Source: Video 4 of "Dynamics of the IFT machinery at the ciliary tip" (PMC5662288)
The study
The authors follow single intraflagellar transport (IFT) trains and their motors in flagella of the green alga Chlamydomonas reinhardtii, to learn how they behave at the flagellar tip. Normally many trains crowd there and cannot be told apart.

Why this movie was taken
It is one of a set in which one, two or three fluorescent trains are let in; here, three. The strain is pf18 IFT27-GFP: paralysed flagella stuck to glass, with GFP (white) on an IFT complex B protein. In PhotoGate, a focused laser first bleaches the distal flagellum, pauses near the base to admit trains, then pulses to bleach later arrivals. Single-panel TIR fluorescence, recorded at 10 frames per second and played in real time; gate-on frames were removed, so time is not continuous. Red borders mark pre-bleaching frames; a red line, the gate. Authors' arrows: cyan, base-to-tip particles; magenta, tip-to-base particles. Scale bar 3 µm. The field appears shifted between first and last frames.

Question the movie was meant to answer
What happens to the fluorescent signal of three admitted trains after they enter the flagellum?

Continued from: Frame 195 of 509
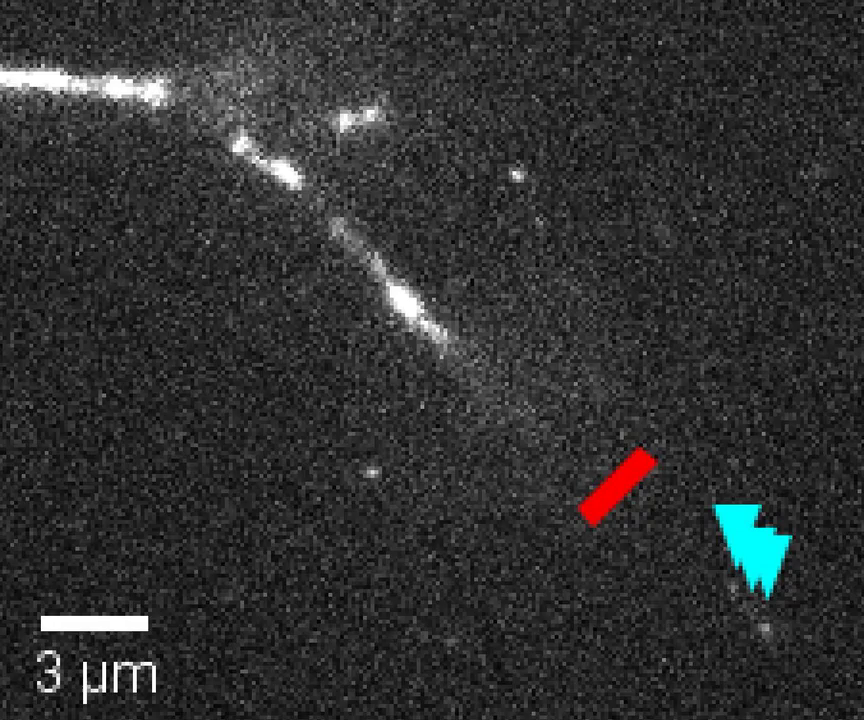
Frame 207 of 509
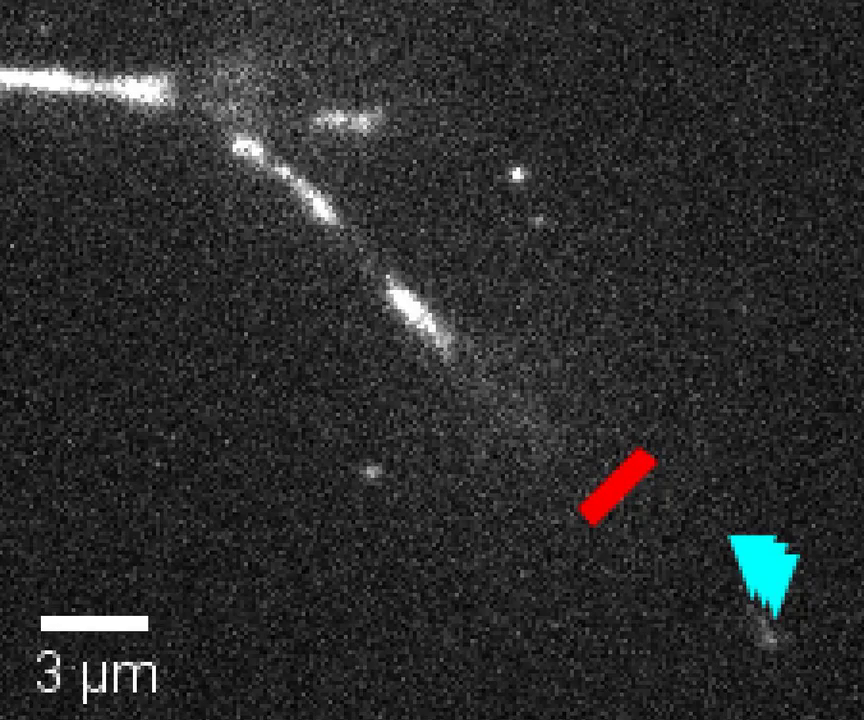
The leading trains are probably reaching the distal tip and slowing there, while the trains behind catch up. The leading end of the IFT27-GFP signal advances only about 0.3 µm in 0.4 s, or 0.7 µm/s, whereas the rear train gains roughly 0.8 µm at about 2 µm/s. The file therefore shortens, ending as one faint signal near the tip, and the authors' three arrows close up with it. Kinesin-2 running out of axoneme would explain it, but the trains also bunched in mid-shaft, so arrival needs a sustained stop to confirm it. Such weak, overlapping signals cannot show whether trains have fused or IFT-B has disassembled. Nothing labelled departs basally or follows from the gate.

In the opposite flagellum, IFT-B returning from the tip side meets the cluster travelling tipward. They overlap and pass in mid-shaft, as opposing retrograde and anterograde trains would, and the tipward cluster carries on beyond the crossing.

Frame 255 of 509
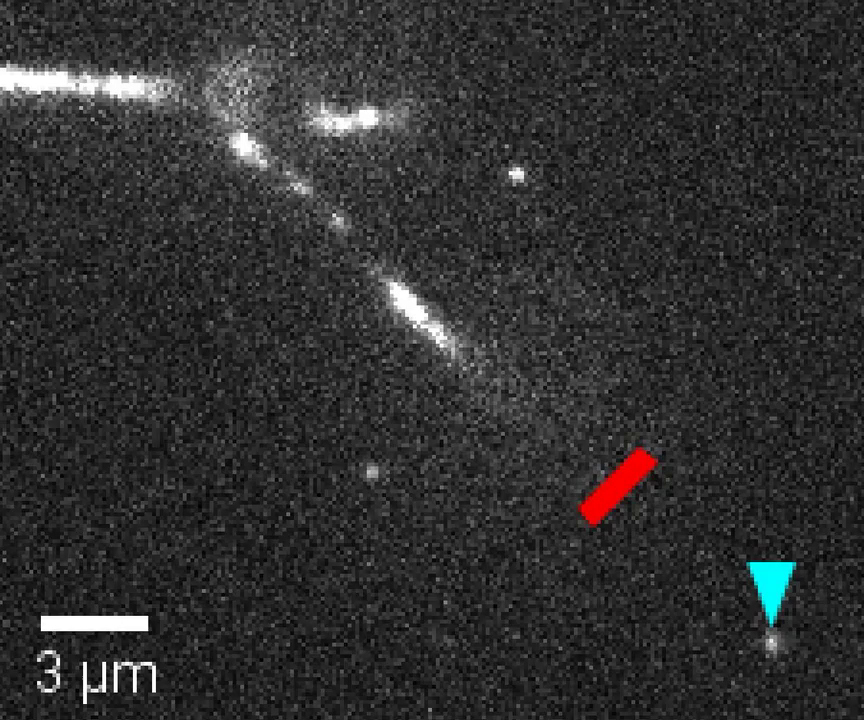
All three admitted trains have now reached the flagellar tip, and their IFT-B is held there as one pool. A rear IFT27-GFP spot first trails the leading signal by about 0.8 µm. It then closes the gap, and a single compact spot remains, marked by the authors with one arrow in place of three. That spot stays put for the last 0.8 s, and the leading IFT-B has been there about 1.5 s. The sustained stop confirms the arrival suspected last time; the mid-shaft bunching never stopped moving.

Kinesin-2 has presumably run out of axoneme, and from other work trains are taken apart and remodelled here before dynein-1b takes over. The movie cannot show that step: intact trains parked side by side and a mixed pool of IFT-B would both give one blurred spot. Nothing labelled has clearly left basally, nor passed the gate. In the opposite flagellum the bright tipward train reaches its own tip pool while other IFT-B returns toward the base, so the pause is local to this tip.

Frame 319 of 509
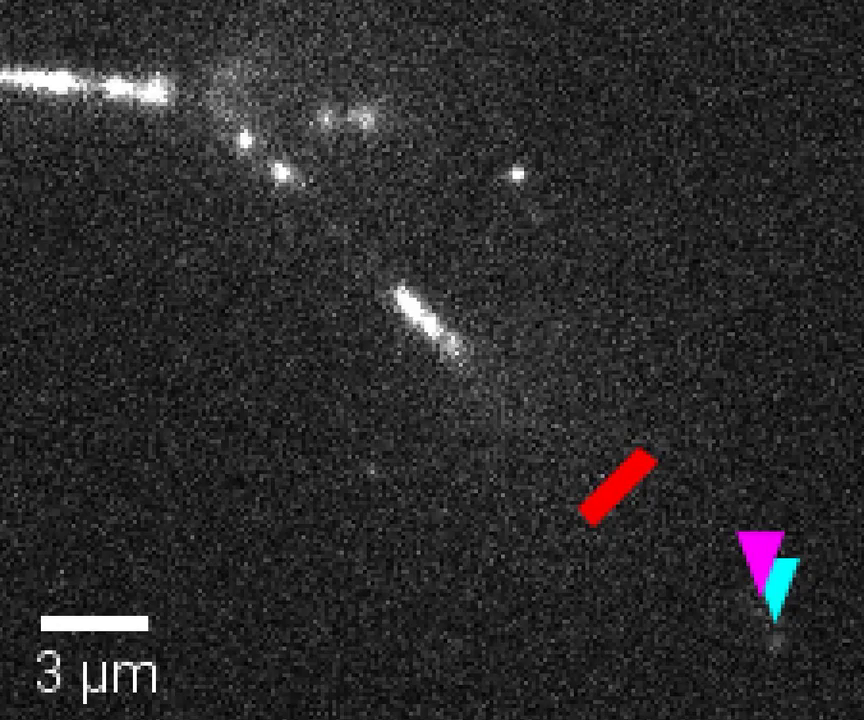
The tip is now sending IFT-B back toward the base, and it does so in portions. A faint IFT27-GFP particle leaves the pool roughly 1 s after the last train joined it and is visible about 2.7 µm from the tip while a distinct spot still remains there, so the admitted material does not all return together. The authors' tip-to-base arrow tracks it to about 4 µm, and a barely visible speck farther on may be the same particle nearing the gate. Its pace, about 2.7 µm/s, is clearly faster than the admitted trains' 1.5–1.9 µm/s inbound; it resembles the return traffic in the opposite flagellum and fits dynein-1b having taken over.

The pool keeps about two thirds of its brightness after this first loss. A second departure follows about 1.5 s later: the tip signal stretches basally, gains a new return arrow and becomes much dimmer. Export and photobleaching could both contribute to that loss.

Staggered departures after pooling are compatible with trains being broken up and reassembled, but one original train leaving intact before the others would look similar. Counting further departures, especially more than three, would help separate these.

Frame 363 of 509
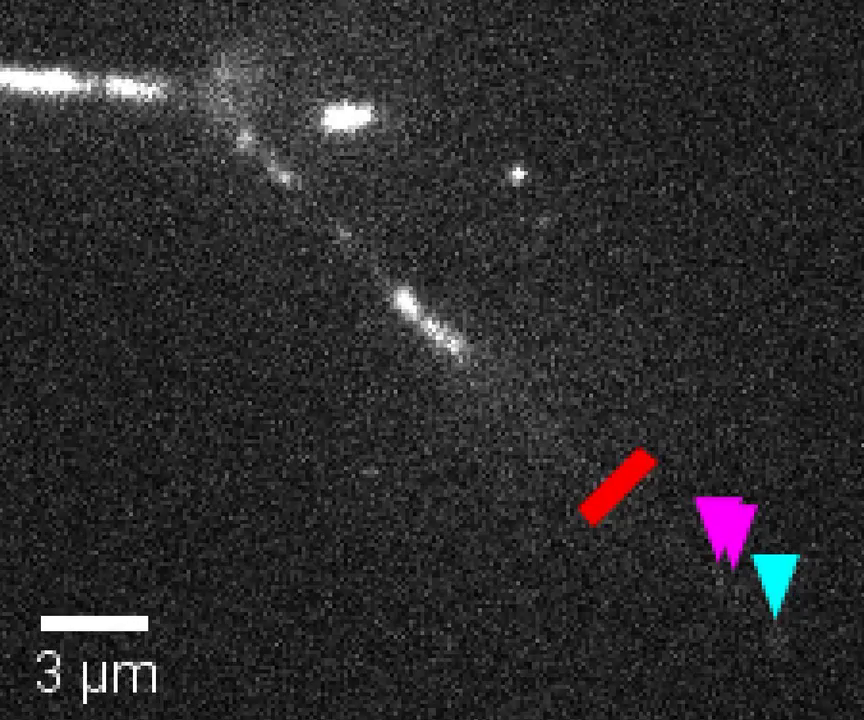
The tip is still emptying piece by piece, and three return departures can now be counted. The second one, only beginning last time, is confirmed: a faint IFT27-GFP spot moves basally while another spot still sits at the tip, then slows almost to a halt a little under 2 µm out. A third particle then leaves the tip and runs up behind it at about 2 µm/s. The tip is now barely above background, as if most labelled IFT-B has been exported or bleached.

The third particle catches the halted one, and for about 0.4 s they cannot be told apart. By the end two return arrows stand there again, roughly 0.5 µm apart. Most simply these are the second and third particles parting, so the count stays at three, no more than the trains admitted, and does not yet separate splitting from intact turnaround.

In the opposite flagellum a returning cluster has also stalled, about 1.5 µm from its tip. Another leaves that spot and heads for the basal patch at about 2.5 µm/s, resembling dynein-1b-driven return.

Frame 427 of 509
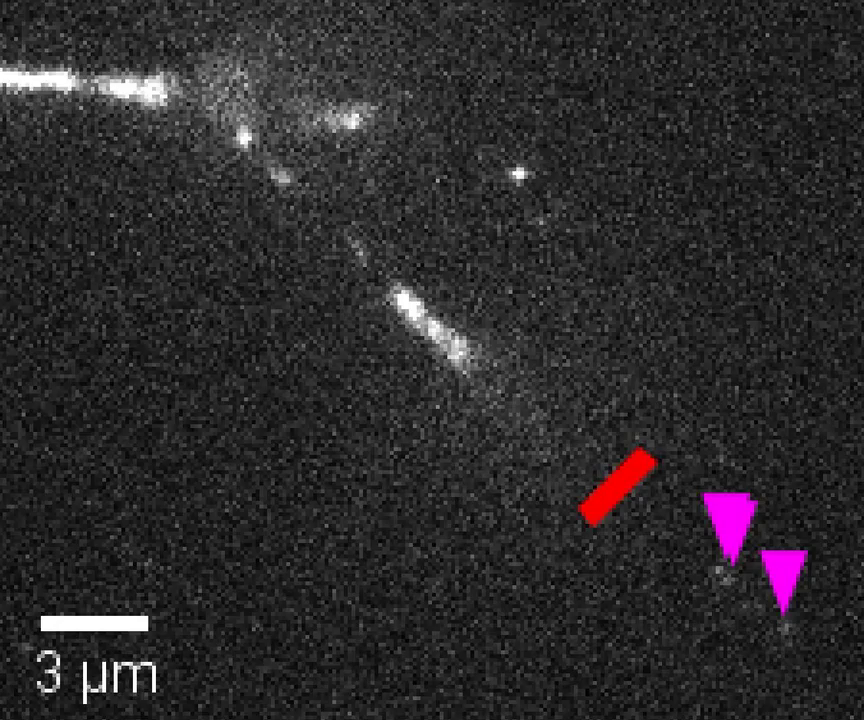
The admitted IFT-B can now be counted as more particles than the three trains that arrived, which favours trains being split at the tip over each one returning whole. One of the paired returning particles moves off at about 2 µm/s, fitting dynein-1b transport, and is lost about 2 µm short of the gate. Later a second arrow and, briefly, a second spot separate from the particle left about 2 µm from the tip, and the spot still at the tip has its arrow changed to a return arrow. With the first returner already gone, that makes about five. The count leans on the arrows, because the IFT27-GFP spots are near noise. No separate departure from the tip was marked for the newly split particle, so two pieces may have left together. Nor can the count show whether pieces of different trains were mixed.

The particle about 2 µm from the tip stays near the same place for about 2 s. Returning IFT-B can therefore pause after leaving the tip. In other pf18 cells retrograde trains pause when their membrane glycoprotein cargo sticks to the glass (PMC3679542), which could apply here as well as weak dynein engagement. A faint tip spot persists, so the pool was less depleted than I suggested.

In the opposite flagellum, IFT-B returning from the tip side passes through the basal patch toward the base.

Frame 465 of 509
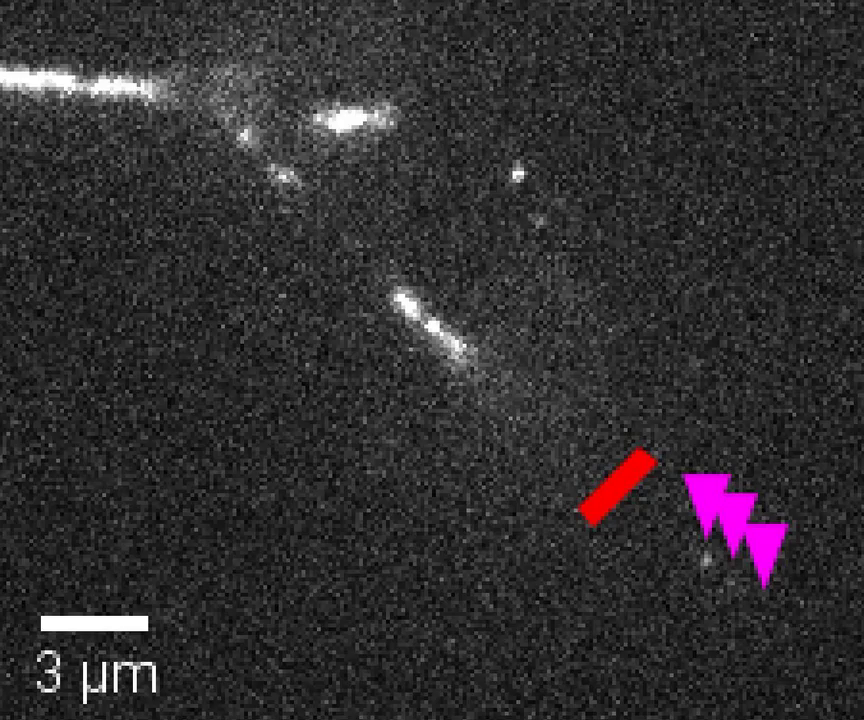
The flagellum is clearing its last labelled IFT-B from the tip, and the pieces return separately and at uneven speeds. The final tip particle waits for about 0.4 s, then its arrow moves basally by nearly 1 µm and stops again, leaving no clear IFT27-GFP spot at the tip. Its own spot is lost in noise once it moves, so this departure rests mainly on the authors' tracking.

The overlapping pair separates. The leading particle drifts 0.6–0.8 µm toward the gate and briefly sharpens into a clear spot, while the other's arrow barely moves. That supports two particles there, and the resumed motion argues against permanent arrest. At roughly 0.5 µm/s, against 2.7 µm/s for the first returner, dynein-1b may be engaging intermittently, or the train may be dragging a membrane cargo stuck to the glass; the movie shows neither motor nor cargo.

No particle is added, so the count stays near five for three admitted trains. This still favours splitting, without proving that IFT-B from different trains mixed.

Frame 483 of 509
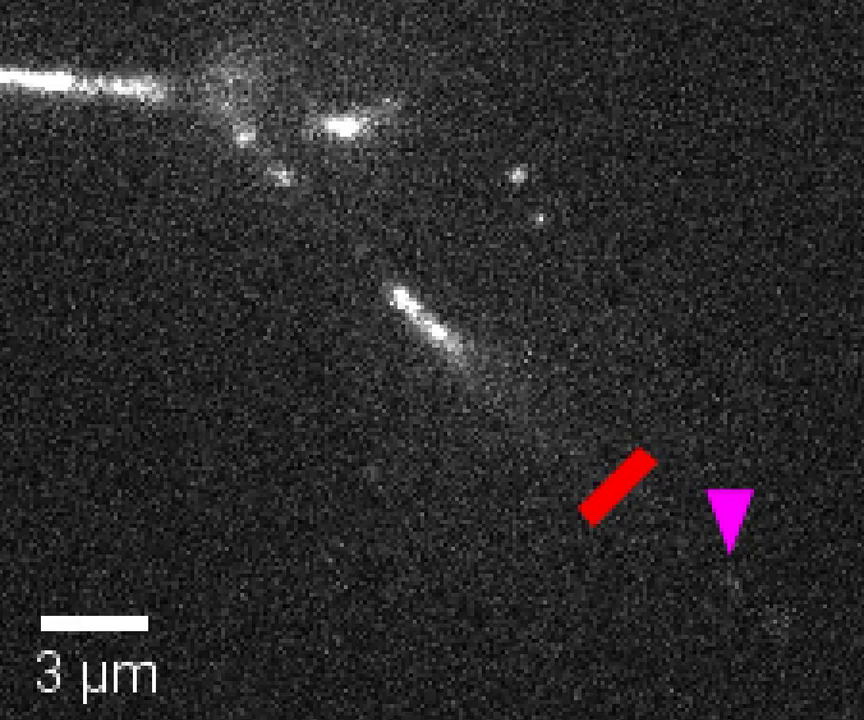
The last labelled IFT-B is dropping out of view in the distal flagellum while the return stays uneven. Two separate faint IFT27-GFP spots, about 1.3 µm apart, appear together in mid-interval under the authors' two arrows, giving direct support that the once-overlapping pair is two particles. The leading one picks up speed, covering about 0.6–0.7 µm toward the base in 0.5 s, a little over 1 µm/s, while the other barely moves. Sharing one axoneme yet moving differently suggests each has its own dynein-1b engagement or its own attachment, with the slower one weakly engaged or held.

The last tip departure, whose spot was never clear after it left, loses its arrow first without further travel. The leading particle is then lost too, over 2 µm short of the gate. Photobleaching to below noise is the likelier cause, since at its pace it could not have reached the gate in the time. These losses do not show IFT-B coming apart. No convincing new departure follows, so the count remains about five.

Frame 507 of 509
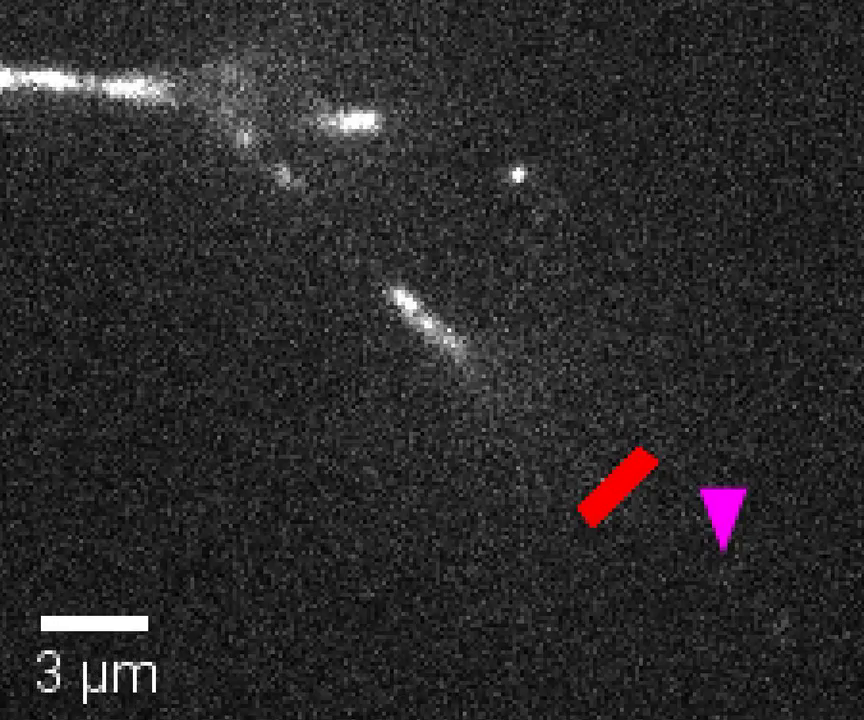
The last labelled IFT-B particle on its way back is essentially stalled a little over 2 µm from the tip. Its IFT27-GFP spot comes and goes near noise and is lost by the end, while the authors' arrow creeps only about 0.2 µm toward the base in 0.8 s, hardly more than the tracking uncertainty. It is probably held, by weak dynein-1b engagement or by adhesion to the glass, and final photobleaching would explain its disappearance better than exit at the base, since it is still about 4 µm short of the gate. No new departure is convincing; a haze at the former tip is too weak to call a remaining pool.

The opposite flagellum now shows only its tip spot, the cluster stalled about 1.5 µm from that tip and the basal patch, with no labelled train that I can follow. What look like another cell's flagella still have clusters separating and merging, so IFT itself has not failed in general.

Overall, three trains arrived, pooled for a second or more, and returned as about five particles at separate times. This favours splitting and reassembly at the tip over intact turnaround; mixing between trains remains unproven, because all carry the same label.

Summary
IFT trains carry IFT-B along the flagellar axoneme: from other work, kinesin-2 drives them tipward and dynein-1b brings material back. Each recorded image fills three frames, so the file runs at 30 frames per second and lasts 17 s; gate pulses, once a second, blank 0.2 s each. At 0–0.5 s the unbleached flagellum carried dense two-way traffic and a bright tip pool. After the bleaching gap, at 1.8 s, its resident IFT27-GFP was dark and a close group of labelled trains was entering near the base. Two were resolved by about 2.4 s and three stood in file at about 6.2 s. They travelled at about 1.5–1.9 µm/s, closing up and parting without turning back. The leader slowed at the tip at about 6.8 s and by 7.7 s all three formed one stationary spot. From 8.6 s IFT-B left in portions, the first at about 2.7 µm/s. Two particles halted about 2 µm out, and by 14.2 s about five had been marked. The last labelled IFT-B faded by 17 s, probably by bleaching. The opposite flagellum carried two-way traffic at first; its last labelled tipward train arrived at about 8 s and labelled returns were followed until about 14 s.

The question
The movie answers this partly. The signal of three admitted trains moves to the tip, gathers there for about 1–2 s before any leaves, then departs as separate, fainter particles over the next 6 s. Transit is clear from frames 55–195, with all three trains visible just before frame 189, and pooling from frames 207–255. Staggered return is shown by frames 255–465. About five particles exceed three arrivals, which favours trains being split and rebuilt at the tip over intact turnaround. That count leans on the authors' arrows, since the spots are near noise; only four departures from the tip are marked, and the fifth particle separates from one already paused on the shaft. A companion recording helps: a single admitted train came back as two particles, one after the other. Disassembly itself is not visible, and because every train carries the same GFP, mixing between trains cannot be shown.

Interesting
1. Returning IFT-B halted about 2 µm from the tip, and one particle stayed near there for some 5 s while others moved on. A cluster in the opposite flagellum also stalled about 1.5 µm from its tip. In pf18 cells, retrograde trains are known to pause when their membrane glycoprotein cargo adheres to the glass (PMC3679542); weak dynein-1b engagement is the alternative. Confidence in the stall is moderate, low on its cause. Two-colour imaging of IFT-B with dynein-1b, or with the glycoprotein FMG1-B, would decide.

2. IFT-B persisted near the base of the opposite flagellum while clusters left it tipward and others merged into it. It could be a staging pool or stalled trains. I am fairly sure of the patch, less of its role. Photobleaching it alone and measuring recovery, with a basal or transition-zone marker, would test this.

3. In the opposite flagellum no labelled tipward train could be followed after about 8 s, although returning ones still could for some 6 s more. Later trains may have been dark: IFT-B from returning trains is partly reused at the base (PMC5451262), so bleached IFT-B could pass from one flagellum to the other, and general photobleaching adds to it. Entry of trains may instead have stopped. Confidence is moderate on the absence, low on its cause. Recording the same cell without gate pulses would separate these.

